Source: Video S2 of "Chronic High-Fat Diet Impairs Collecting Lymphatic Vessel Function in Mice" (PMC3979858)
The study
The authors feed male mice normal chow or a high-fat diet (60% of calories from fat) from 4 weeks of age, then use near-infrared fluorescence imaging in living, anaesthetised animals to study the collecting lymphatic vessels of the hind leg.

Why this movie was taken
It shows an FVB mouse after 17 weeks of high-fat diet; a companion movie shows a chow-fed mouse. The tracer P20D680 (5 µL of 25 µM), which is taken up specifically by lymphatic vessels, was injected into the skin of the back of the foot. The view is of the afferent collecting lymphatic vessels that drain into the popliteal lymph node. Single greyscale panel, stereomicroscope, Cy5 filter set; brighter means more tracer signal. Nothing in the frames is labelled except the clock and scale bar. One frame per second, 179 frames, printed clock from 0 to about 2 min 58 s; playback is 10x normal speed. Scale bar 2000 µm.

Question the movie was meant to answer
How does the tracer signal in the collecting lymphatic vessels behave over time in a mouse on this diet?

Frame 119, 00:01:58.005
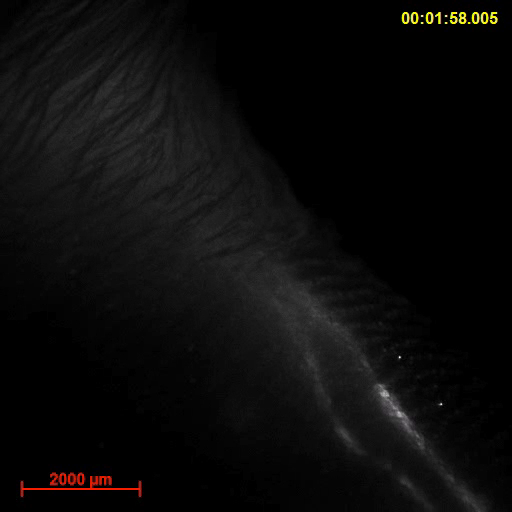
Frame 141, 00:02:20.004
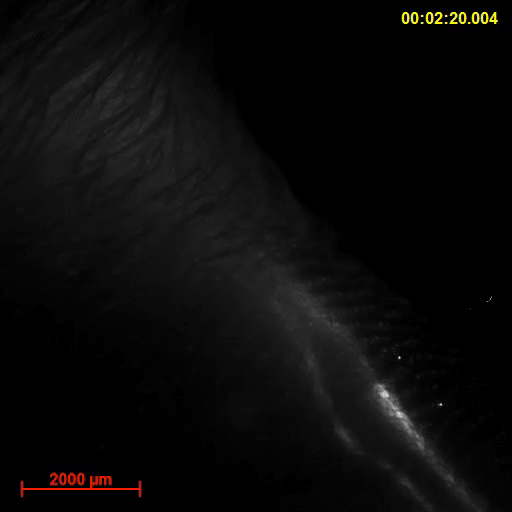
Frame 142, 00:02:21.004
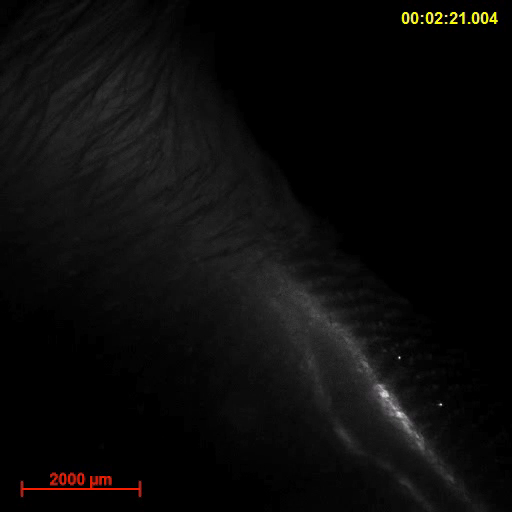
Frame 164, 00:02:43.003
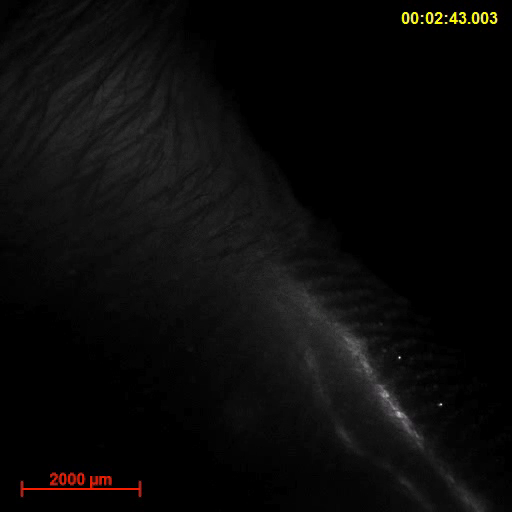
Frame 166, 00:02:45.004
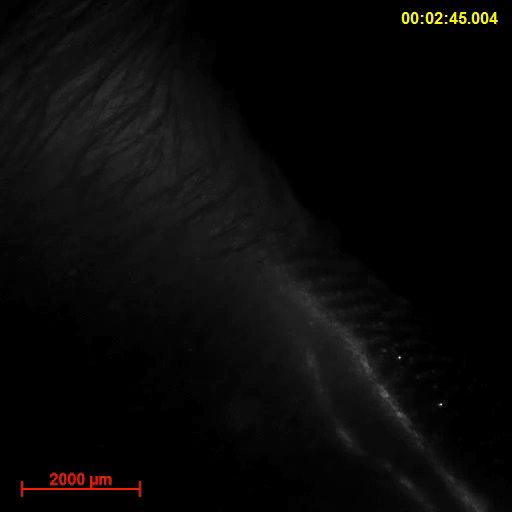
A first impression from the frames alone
One chamber stays silent for about 67 s while neighbours on both sides contract, then empties strongly. Frames: the chamber empties at about 97 s and not again until about 165 s. Within that gap only the nodal side empties at 109-111 s and only the foot side empties at 140-141 s. At 165 s the chamber falls to about half its held signal. Inference: contraction failed to enter it from either direction while the ability to contract remained, suggesting intermittent poor coupling or low excitability at one lymphangion. Established: collector contractions spread through electrically coupled muscle. The muscle is not visible, and one animal cannot tie this to diet.

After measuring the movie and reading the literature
Lymph vessel chamber skips beats its neighbours make
In an obese mouse, one pumping section of a leg lymph vessel stayed still for over a minute while the sections on each side each contracted once without it; one-sided skipping is also visible in a lean mouse, and patchy coordination of lymph vessel sections is already known.

Collecting lymphatics are chains of small muscular pumps separated by valves. The first reader saw one of these, in a mouse on high-fat diet, stay full for over a minute while neighbours on both sides emptied, then empty itself.

The pixels support this. The chamber empties and refills at 13, 48, 73, 97 and 165 s, by 32-50%, against about 1% frame noise, and two detectors agree. Between 97 and 165 s it never empties. In that gap the nodal side empties at 110 s (31%) and the foot side at 140-141 s (47%). The foot-side bolus crosses the chamber, which brightens and settles without undershoot, and fills the nodal side. Movement and saturation are excluded.

The count is small: 1 of 6 nodal events and one foot-side event missed the chamber. All five of its emptyings had a nodal partner, so that border usually conducts. Poor coupling would have to be occasional. A hidden contraction with instant refill is unlikely: the neck beside the border narrowed with 5 of 5 emptyings and 0 of 2 skipped events. But that test was chosen afterwards, shows stray narrowings, and fails in one of four windows. At 110 s the nodal 0.3 mm of the chamber dipped by 8-13%, so that wave may have entered and died. The 165 s emptying was ordinary in size.

In the same animal's inner vessel, neighbouring segments also fire separately. In the chow-fed mouse, 6 of 15 detected nodal-segment events lack an upstream partner, so one-sided skipping is not special to high-fat diet. The exact two-sided pattern was not cleanly repeated there: the best candidate never emptied and refilled at all, so its silence proves little. One mouse per diet cannot test a diet effect, and tracer brightness at one frame per second cannot separate coupling, excitability, pressure, flow or anaesthesia.

The paper reports irregular, infrequent contractions on high-fat diet but, in what I read, does not analyse segments. Its Fig 2C resembles the inner vessel of this movie by eye, so this chamber was probably not plotted. Figs 3, 4, S1 and S2 do not show it.

Variable entrainment between neighbours is already stated as established. The nearest mouse study, PMC7600536, found complete propagation in controls and cut-off waves after muscle Cx45 deletion. What is left is a modest new case: occasional skipping in FVB mice without a known coupling defect, and a caution about single-region contraction counts.

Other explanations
1. B contracted at 110 or 140 s but refilled within a frame: about 8%. Against: the five emptyings took about 2-5 s to refill; no neck narrowing at either time in the three informative windows. For: at 140 s tracer leaves B within 1-2 s, so a weak contraction could be hidden by inflow at 1 frame/s. Deciding test (wall diameter, faster imaging) cannot be run here.
2. The 110 s wave entered the nodal 0.3 mm and died (decremental conduction): about 40% for that event. For: transient 8-13% dip there. Against: the neck between did not narrow, so valve-sinus shape change or local stretch is equally possible.
3. Passive squeeze or movement: about 5%. Against: motion at most 0.1 px. For: some inner and outer events coincide (about 12, 73, 97, 110 s), which could mean shared input.
4. Low pressure kept B below its firing threshold: about 20% as cause. B looked full, but pressure was not measured.
5. Flow-induced inhibition by the bolus: about 10% as cause; only relevant after 140 s.
6. Diet effect: not testable with one mouse per diet.

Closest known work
Nearest: PMC7600536 (opened). Mouse afferent popliteal vessels, in vivo and ex vivo space-time maps. In controls 92.6% of in vivo contractions began downstream and all propagated over the whole segment studied; muscle Cx45 deletion gave cut-off waves and alternating pacemakers. Same: vessel, approach, nodal-side starts, truncated waves. Left as new: truncation in an FVB HFD mouse and one-sided skipping in an FVB chow mouse, neither with a known coupling defect.
PMC12148206 (opened by keyword): 'variable degree of entrainment between adjacent lymphangions' stated as established; waves that weaken or stop when pressure changes. Rat mesentery, ex vivo.
PMC10692214 (opened by keyword): reports that Zawieja 1993 found one lymphangion contracting while neighbours are in diastole. The 1993 paper was not opened.
PMC4785392 (opened by keyword): same tracer, mouse flank; occasional quiescent vessels, not single silent chambers.
PMC4726274 (opened by keyword): obese mice have more than 2-fold lower collector frequency; no coordination analysis in the passages read.
PMC6459625 could not be opened.

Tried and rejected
Movement: at most 0.1 px. Saturation: none in sampled gap frames. Threshold choice: same five emptyings at 5-20% and with a refill-requiring detector. B's own width: insensitive. Neck width: works in three of four windows, with stray narrowings, and fails at s 160-175. 'Unusually strong' emptying: rejected. Generally poor coupling at the nodal border: rejected, 5 of 5 B emptyings were shared. Chow outer segment as an exact parallel: downgraded, as it never shows an emptying with refill. Detector limits: slow declines and steps are sometimes counted (A at 18 s, chow q at 123 s), and matching used a 4 s window.

